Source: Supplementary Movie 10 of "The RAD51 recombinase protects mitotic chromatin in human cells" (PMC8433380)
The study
The authors synchronise human cell lines, with or without mild replication stress from low-dose aphidicolin in S phase, release them into mitosis with various inhibitors, and ask how incomplete DNA replication and RAD51 relate to mitotic progression.

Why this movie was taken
It is one of a set of live confocal recordings used to measure mitotic duration. It shows a U2OS cell (human osteosarcoma line) expressing mCherry-tagged histone H2B (chromatin, red) and GFP-tagged lamin B1 (nuclear envelope, green). Cells were synchronised by double thymidine block and release, without aphidicolin in S phase, held at G2/M for 12 h with the CDK1 inhibitor RO3306, then released. AZ3146 (2 µM), which inhibits MPS1, a kinase central to the spindle assembly checkpoint, was added directly after release. Single panel, 10 frames, 5 min apart; printed clock 0 to 45 min. Scale bar 5 µm.

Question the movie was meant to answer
How do the chromatin and nuclear envelope change through mitosis in a cell treated with the MPS1 inhibitor, and when does each change happen?

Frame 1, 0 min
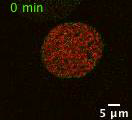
This U2OS cell is poised at the G2/M boundary, with its nucleus still intact. H2B-mCherry reports the chromatin, and lamin B1-GFP reports the lamina, the filament mesh beneath the inner nuclear membrane. RO3306 held CDK1 inactive for 12 h, so the cell could probably accumulate cyclin B without entering mitosis. In other work, washing the drug out lets CDK1 activate quickly: condensin compacts the chromosomes, and phosphorylated lamins depolymerise as the envelope breaks down. Kinetochores not yet attached to microtubules then recruit MPS1, which starts assembly of the checkpoint complex that restrains APC/C. That restraint preserves securin and cyclin B until every chromosome is attached. With AZ3146 blocking MPS1, the brake should be weak, so the movie asks how soon the chromosomes separate and whether they align first.

Here H2B fills a rounded nucleus roughly 25 µm across, with no separate chromosomes, and a faint lamin B1 rim follows much of its edge, so the lamina has not dispersed. The large size fits replicated DNA after a long G2 hold, though it does not measure DNA content. The chromatin is mottled, and some dark gaps may be nucleoli, but compression makes the fine texture unreliable, so I can't distinguish late G2 from the earliest prophase condensation.

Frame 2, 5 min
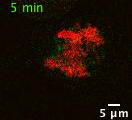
The cell has entered mitosis within one 5-min interval: its chromatin has condensed and its nuclear lamina is coming apart. The even H2B-filled nucleus has become dense, brighter clumps with chromatin-free gaps, as expected when condensin packs the same histones into less volume. The continuous lamin B1 rim is gone, which fits CDK1-driven lamin depolymerisation, but the lamin has not yet dispersed. About 70% of the lamin B1 signal still lies over the chromosomes, against more than 90% before, and bright patches fill the gaps between them, so the released lamin has barely left the former nucleus. The abruptness fits CDK1 switching on all at once, probably because the arrested cell already held enough cyclin B, though the clock need not start at the washout itself.

The chromosomes have not formed a single metaphase plate. Two dense groups lie roughly 13 µm apart, with fainter chromatin between them, all still within about the former nuclear diameter. I favour prometaphase, with microtubules only beginning to capture and sort chromosomes; the two groups could be opposite sides of the ring that chromosomes form around the nascent spindle in some HeLa cells (PMC5832872). A premature anaphase with chromatin trailing between the poles is possible under MPS1 inhibition, but only further separation would show it; sister chromatids cannot be resolved here.

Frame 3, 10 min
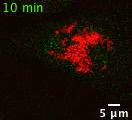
The cell is in prometaphase, its spindle probably gathering the chromosomes toward the middle while the lamina finishes dispersing. The two dense H2B groups have not moved further apart. Instead they have merged, with bright chromatin filling the formerly faint zone between them, which argues against the premature anaphase I left open at 5 min. A shift in cell orientation or focal plane could contribute to the change.

Alignment is far from complete. The central mass is irregular, with arms projecting from it, and several small chromatin pieces lie apart on both sides, roughly 10 µm or more from its centre. These are probably chromosomes not yet congressed; in other cells, dynein and CENP-E carry such stragglers along microtubules, and MPS1 inhibition impairs alignment and correction of faulty attachments (PMC2858645). Normally their unattached kinetochores would delay anaphase, so whether this cell waits for them will test the brake.

Lamin B1 has now left the chromosomes: the share of its signal over chromatin has halved, from about 70% to 36%, and chromatin is no brighter than the zone around it. The lamin now lies between the chromosomes and in the nearby cytoplasm, most strongly in a patch flanking the mass.

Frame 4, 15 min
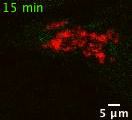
The cell has most likely entered anaphase between 10 and 15 min without first aligning its chromosomes. The bright central mass has split into two dense H2B groups about 18 µm apart, and the chromatin now spans roughly 30 µm, wider than the original nucleus. Unlike the split at 5 min, this one opened from a gathered mass, and the outlying pieces on both sides have also moved outward, as if spindle elongation were carrying them with the poles. A tilt of the spindle could exaggerate the spacing, so the next frame must confirm it.

The uncongressed chromosomes seen at 10 min did not hold the cell back. With MPS1 inhibited, APC/C was probably free to destroy securin and cyclin B, letting separase cut cohesin. Strands and clumps of H2B still lie between the groups, probably lagging chromosomes with uncorrected attachments; under-replicated or entangled DNA could also contribute. Lamin B1 remains diffuse, with no rim re-forming yet.

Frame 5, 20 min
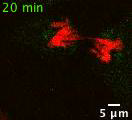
The cell is in mid-to-late anaphase, with two clearly separate chromosome sets. Because the sets already stood about this far apart at 15 min, anaphase most likely began between 10 and 15 min, as I proposed. With the lamin rim lost between 0 and 5 min, that leaves only about 5 to 15 min before separation. The vehicle-treated companion cell in this set first formed a plate and took about 25 to 35 min over the same steps; in other human cells, blocking MPS1 brought half of them to furrowing within 10 to 12 min of envelope breakdown (PMC2858645). The short interval therefore fits a disabled checkpoint.

The two H2B masses are now about 19 µm apart, barely more than before, but the zone between them has nearly emptied. Most trailing chromatin has therefore been drawn into one mass or the other, probably by shortening kinetochore fibres. The outlying pieces now abut or have merged with the masses.

Tapered H2B arms still point toward the midzone, and a thin thread appears to span the roughly 6 µm gap. This is probably a chromatin bridge stretched between sisters that remain linked by catenation, unfinished replication or fusion; a chromosome pulled toward both poles is also possible. Lamin B1 stays weak and patchy, with no new rim.

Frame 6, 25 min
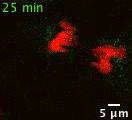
The cell is finishing anaphase and probably approaching telophase: its chromosome sets have nearly stopped moving apart, and their trailing arms are being drawn in. Their centres are about 20 µm apart, but the tapered H2B arms that faced the midzone have shortened, widening the clear gap from about 6 to 8-9 µm. Neither set covers less area than at 20 min, so arm retraction rather than tighter compaction explains the change.

The thread between the sets has faded to a barely detectable trace. The bridge may have been resolved by topoisomerase II or the PICH-BLM machinery, or broken, but it could also have thinned below detection or left the focal plane. A small H2B projection still lags on one set's midzone side.

Both sets have smoother outlines but remain bent and lobed rather than forming compact plates, which fits segregation from an unaligned mass and could yield misshapen nuclei. Lamin B1 is probably starting to return to them. Its signal over chromatin now clearly exceeds that just outside, about twice as strong, whereas at 15 min the two were nearly equal. No rim is visible, and patches remain on the sets' outer, pole-facing sides. In other cells, lamin B1 concentrates on chromosome surfaces at the anaphase-telophase transition (reviewed in PMC8427529).

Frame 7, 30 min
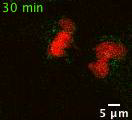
The cell is probably entering telophase: its chromosome sets have stopped separating (still about 20 µm apart) and are beginning to loosen while lamin B1 gathers on them. One set's H2B has dimmed while its lobes broadened and rounded, as expected if falling CDK1 activity and phosphatases reverse condensation. The other set keeps a dense core, but its end lobe has also dimmed and rounded. A tilted division or focal drift could explain this unevenness, so decondensation remains tentative.

Nearly 60% of the lamin B1 signal now lies over chromatin, up from under 40% at 15 min, and its strength at the chromatin edge has about doubled since then. The same phosphatase activity that loosens chromatin would also dephosphorylate lamins and let them bind again. The signal is as strong inside the sets as at their margins, so this is recruitment rather than a resolved rim. A thin lamin B1 line at the denser set's midzone edge is too close to background to interpret.

The H2B thread is no longer discernible, though one set retains its midzone projection. Both sets remain lobed with narrow waists, so the shape left by unaligned segregation is persisting as nuclei begin to form.

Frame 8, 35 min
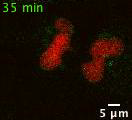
The cell is now in telophase, and both chromosome sets are decondensing, which strengthens the tentative reading at 30 min. The denser set has lost most of its bright H2B core while lengthening from about 17 to 22 µm, its far end swelling into a rounded lobe. Its sister has also dimmed, lengthening from about 18 to 21 µm and gaining about a fifth in area. Dimming with expansion fits chromatin loosening as CDK1 substrates are dephosphorylated. The total H2B signal has not fallen, so bleaching is not the cause, though some of the lengthening could be a tilted end coming into focus.

The centres are about 19 µm apart, so the spindle has probably finished elongating. The midzone projection has largely merged into a blunt lobe, and no bridge is visible.

The thin lamin B1 line I noted at the midzone edge has not persisted, so it was probably not a growing lamina. The broader return of lamin B1 has held: chromatin keeps the level reached at 30 min within error while covering more area, and the surrounding cytoplasm has dimmed slightly. The set that loosened first shows slightly more lamin at its edge than inside, but neither set has a visible continuous rim, and both keep narrow waists.

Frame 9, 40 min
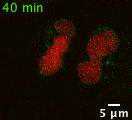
The cell is progressing through telophase, with chromatin swelling into rounded lobes as nuclei form. In the dimmer set, both H2B lobes have thickened slightly, the larger from about 8 to 9 µm, and the whole set has gained about 15% in area. This is probably continued decondensation, plus nuclear import if membrane has already sealed around the chromatin. The sister remains brighter, so its chromatin may be loosening later, or it may lie better in focus.

A thin waist still joins the lobes of the dimmer set, while the sister's small end lobe is now linked only by a faint neck. If envelope seals over these shapes, they could become multilobed nuclei or a micronucleus, a plausible legacy of segregation without alignment.

Lamin B1 continues to concentrate on chromatin while the surrounding signal declines. In the dimmer set it is now stronger at the edge than inside, by a margin similar to that of the intact G2 nucleus, as if lamin were collecting at the new nuclear surface. The brighter set shows no such edge. Lamina reassembly is therefore probably under way, first on the more decondensed chromatin, but colour compression prevents me from tracing a continuous rim. The sets have drawn closer, from about 19 to 17 µm, so spindle elongation is over. Cytokinesis can't be judged without a membrane marker.

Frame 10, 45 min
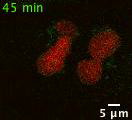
The daughter chromatin continues to decondense in telophase, now more clearly in the set that lagged. Its H2B core has dimmed while its larger end has broadened slightly, from about 9 to 9.5 µm, so delayed loosening now looks likelier than better focus alone. The sister set has changed little, and the sets remain about 17 µm apart.

Both sets keep their waists, and the small end lobe is still faintly linked to its set, so it is not yet a separate micronucleus. Lamin B1 on chromatin has levelled off at about two-thirds of its G2 strength, with the edge of the earlier-loosening set still brighter than its interior. Lamin has therefore largely returned to the daughter chromatin, but a continuous, finished rim cannot be resolved. Weak patches also persist on the pole-facing side of each set, near its waist, and are probably membrane-bound lamin not yet assembled.

Overall, the lamin rim was lost by 5 min and its lamin left the chromosomes by 10 min. Anaphase most likely began between 10 and 15 min without alignment, lamin began returning at about 25 to 30 min, and decondensation was clear by 35 min. The vehicle-treated companion cell aligned its chromosomes and separated them only at 30 to 35 min, so this sequence fits a disabled checkpoint; with one cell each, the time saved is only an indication.

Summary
After release from RO3306, CDK1 probably activates and drives chromosome condensation and lamin depolymerisation. Normally, MPS1 at unattached kinetochores starts the checkpoint signal that restrains APC/C until every chromosome is attached; AZ3146 should weaken that brake.

At 0 min this U2OS cell had an intact nucleus about 25 µm across. By 5 min its chromatin had condensed and its continuous lamin B1 rim had gone, though most lamin left the chromosomes only by 10 min. At 10 min the chromosomes had gathered into an irregular mass, with stragglers on both sides and no metaphase plate. They had most likely begun separating by 15 min, and 20 min showed clear anaphase. A faint H2B thread seemed to join the sets at 20 min and had almost vanished by 25 min.

Separation stalled at about 20 µm. Lamin B1 began returning to chromatin at about 25 to 30 min. Decondensation, tentative at 30 min, was clear by 35 min as the sets dimmed and broadened, one later than the other. By 45 min the cell was in telophase with lobed, waisted chromatin, and the sets had drawn back to about 17 µm.

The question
The movie answers most of this. H2B clearly shows condensation between 0 and 5 min, incomplete alignment at 10 min, probable anaphase onset between 10 and 15 min and decondensation by 35 min. The lamin rim goes between 0 and 5 min, about 5 to 15 min before separation.

The lamin B1 share over chromatin fell from over 90% to about 37% at 10 to 15 min, then rose to nearly 60% at 30 min and about 70% at 45 min. Lamin recruitment therefore started roughly 10 to 15 min after anaphase was first seen, much as in the vehicle-treated companion cell, where lamin visibly returns 5 to 10 min after separated sets appear. Completion of a continuous rim cannot be timed, because the signal is weak.

The vehicle cell formed a plate by about 15 to 25 min and separated it between 30 and 35 min, so the treated cell skipped alignment and reached anaphase about 20 min sooner. Other human cells with MPS1 blocked likewise race through mitosis (PMC2858645). This supports checkpoint loss, but one cell of each kind cannot measure the effect.

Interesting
First, the chromosome sets are already bent and lobed at 25 min, and their waists persist at 45 min. Unaligned segregation may therefore shape multilobed nuclei or micronuclei. I am confident of the lobes, less so of the cause, since the vehicle cell's daughter nuclei also become indented after an aligned division. Longer 3D imaging with a kinetochore marker, with and without AZ3146, would test this.

Second, weak lamin B1 patches recur on the pole-facing side of both sets, from 25 to 45 min. They may be lamin-bearing membrane held near the centrosomes, where lamin B1 has been found in other dividing human cells (PMC5008010), and spindle microtubules there could delay envelope sealing. My confidence is low to moderate because the signal is near background. Centrosome, ER and LAP2β or emerin markers would help, as would brief microtubule depolymerisation in telophase.

Third, a thin H2B thread seems to link the sets at 20 min without aphidicolin. It could be catenated or under-replicated DNA, or a chromosome attached to both poles. I am fairly confident of the thread and not of its cause. PICH and RPA staining, centromere labelling, and topoisomerase II inhibition would separate these possibilities.

